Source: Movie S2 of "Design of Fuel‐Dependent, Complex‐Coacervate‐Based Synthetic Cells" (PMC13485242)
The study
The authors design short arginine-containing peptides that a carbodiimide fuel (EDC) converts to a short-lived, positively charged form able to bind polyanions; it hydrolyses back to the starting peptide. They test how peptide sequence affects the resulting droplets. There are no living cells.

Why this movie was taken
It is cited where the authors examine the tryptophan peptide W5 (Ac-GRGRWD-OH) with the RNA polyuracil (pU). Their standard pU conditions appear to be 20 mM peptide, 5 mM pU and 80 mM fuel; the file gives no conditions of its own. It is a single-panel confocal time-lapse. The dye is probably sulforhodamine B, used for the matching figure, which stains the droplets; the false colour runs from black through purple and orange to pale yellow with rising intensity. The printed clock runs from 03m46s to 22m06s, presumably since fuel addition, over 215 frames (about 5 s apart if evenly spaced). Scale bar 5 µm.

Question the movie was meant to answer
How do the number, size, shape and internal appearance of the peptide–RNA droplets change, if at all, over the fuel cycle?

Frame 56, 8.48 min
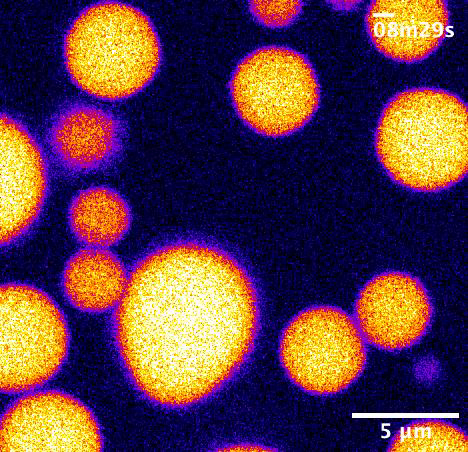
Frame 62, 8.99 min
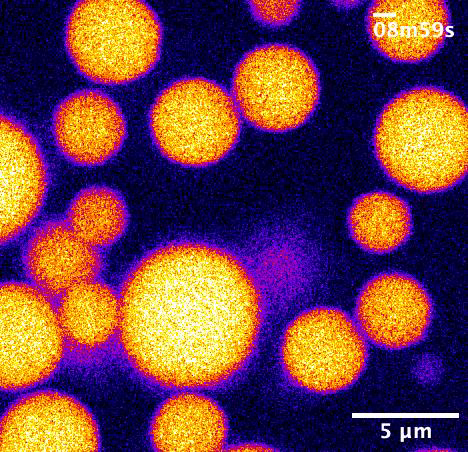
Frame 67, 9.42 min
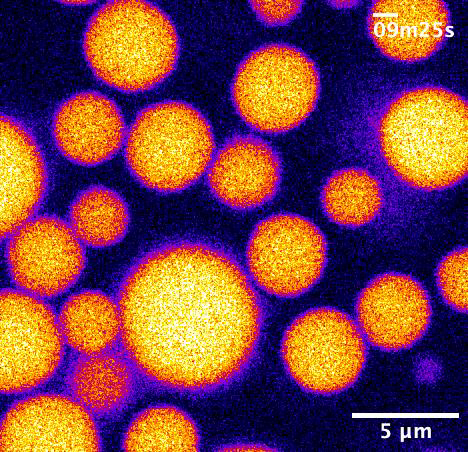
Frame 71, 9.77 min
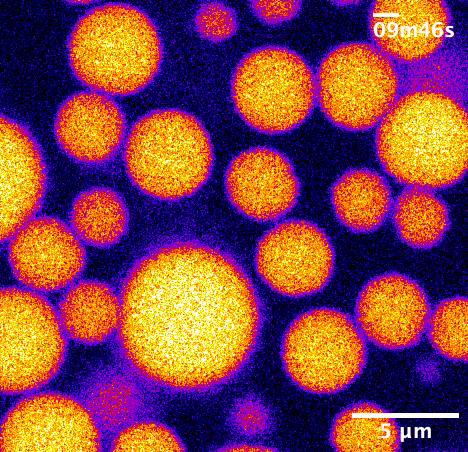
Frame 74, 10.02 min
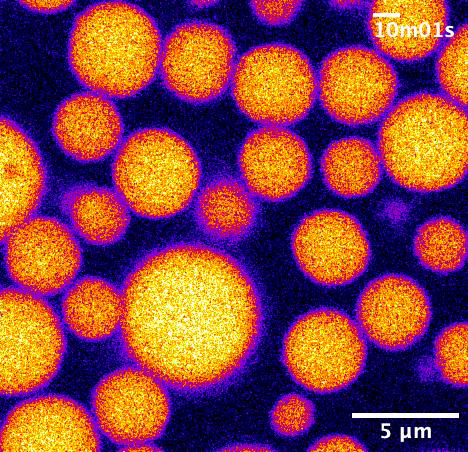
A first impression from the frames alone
Coalescence stops about 1.5 min before any visible internal change. Seen: up to about 8 min 29 s droplets fuse and round within about 5-15 s. From then until the first dim pocket near 9 min 56 s, many droplets arrive, touch and part, but none clearly fuses in this plane although contacts become more frequent. Inference: a surface property (net charge, RNA-rich skin or film drainage) may shift before the bulk visibly demixes, making fusion arrest an early sign of the falling fuel cycle. An alternative is that late arrivals came from the bulk with a different history or sit at different heights. Reduced fusion before vacuoles has been noted in a related peptide-polyuracil system, so the order may be general, but its cause is open.

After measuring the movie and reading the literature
Droplets stop merging before they hollow out
In both available movies of fuel-driven peptide–RNA droplets, visible merging all but stops about 8.3 minutes after fuel addition, roughly a minute and a half before hollows appear, although neighbours come closer together more often.

What cannot be tested comes first: there is one optical plane, no charge or RNA measurement and no forced contact, so the cause of the stop is open.

The observation itself holds. In Movie S2 droplets fuse and round up within 5-15 s until 8m23-8m34. From then to the first dim pocket at 9m56-10m01, none of nine flagged jumps is a clear fusion and one is ambiguous, although neighbours become closer and more numerous. The focus changed at 7m30, before the last fusions, so it does not explain their end.

Movie S3, the same peptide with polyuracil according to the text, gives better numbers. Flagged jumps run at 0.3-0.7 per droplet-minute up to frame 41 (191 events) and 0.02-0.09 at frames 47-61, while near-contacts rise several-fold. By eye about 13 of 20 early flags are mergers; 0 of 27 flags from frame 48 on are. The last clear fusion is near 8m15 and pinprick pockets appear near 9m55. Without event detection, droplet number falls until frame 42 and then climbs by nearly ten per frame as volume input slows.

Several measurements limit this. Fusion was already becoming rarer. Settled neighbours often lay together unfused before the stop. Automatic contact fates still give 2-4% 'merged' afterwards. Size-matched newcomers did not clearly survive longer, mainly because tracks are lost. Interior brightness drifts down before pockets appear, so 'before any visible internal change' goes too far.

On cause, small and middle droplets in S3 move two to three times farther per frame around the stop; the largest change little. Together with liquid-like last fusions this favours a surface change over solidification, but late arrivals with a different history could also explain it. The source's kinetics put activated peptide about a fifth below its maximum by 8 min, a smooth fall against a sharp stop. With polystyrene sulfonate, bound more tightly, number keeps falling and hollow droplets visibly fuse; that is one movie, and concentrations differ.

The source says only that droplets grow by fusion and later form vacuoles; Fig. 4 and supplementary Figs. S3-S8 do not plot fusion. The order is known in kind: a related peptide-poly-U system fused less with time before vacuoles formed (PMC7560875), whereas a microfluidic study followed fusions to 12.6 min (PMC9400878). New here are the rate, the sharp time, the number reversal and the mobility rise.

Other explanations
1. Late arrivals differ in history (smaller, lighter, formed or held in the bulk, less settled). For: newcomers are smaller and more mobile, volume input slows, survival test inconclusive. Against: same time in two movies, and newcomers fail to merge with old large droplets too. ~25%, may coexist.
2. Apparent contacts lie at different heights. For: no z-stack, many blurred arrivals. Against: the same view registered frequent fusions earlier, and droplet number reverses. ~12% as sole cause.
3. Viscosity or gelation, including a mesh at the surface. For: a skin could block merging. Against: round shapes, fast last fusions, pockets that merge and round. ~7%; no FRAP.
4. Focus change, tracking loss or display artefact. For: S2 focus step; late tracking is poorer. Against: fusions follow the S2 step, no step seen in S3, number reversal needs no tracking. ~4%.
5. Fewer collisions. Against: near-contacts rise 2-5 fold. ~2%.

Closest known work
PMC7560875 (opened by keyword; related arginine peptide with poly-U), the nearest: frequent fusion early, 'As time progressed, fusion became less apparent. After 12 min, we observed the first formation of vacuoles.' Same order, same polyanion. Left as new: a rate, a sharp time (~8.3 min, lead ~1.5 min), the reversal in droplet number, the accompanying mobility rise, and the W5 pU versus pSS contrast.
PMC9400878 (opened by keyword; F(RG)3D/pU in microfluidic droplets): growth by fusion, vacuoles near 10 min, fusions followed until three droplets remain at 12.6 min, in a tracked example. So the early stop may not be general.
PMC13031873 (opened by keyword): A-rich DNA makes poly-U droplets fuse less, attributed to stiffening; no time switch.
PMC11053090 (opened by keyword): condensate zeta potentials; higher values could resist fusion. Plausibility only.
PMC9828839 (opened by keyword): pU phase liquid and fast-fusing, pSS core slow-fusing; no stop. PMC11788481 (seen in search only): simulated kinetic arrest of coalescence.

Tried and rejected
Growth jumps without one-to-one linking did not separate fusion from swaps and were dropped. Automatic contact fates are mostly lost tracks: reported, not used as probabilities. Newcomer survival was inconclusive for the same reason. A surge of supply was rejected. The S2 focus change was rejected as the cause. The S1 jump rate is contaminated by swaps, so its number trend and visible fusions are used. Solidification is judged unlikely, not measured.

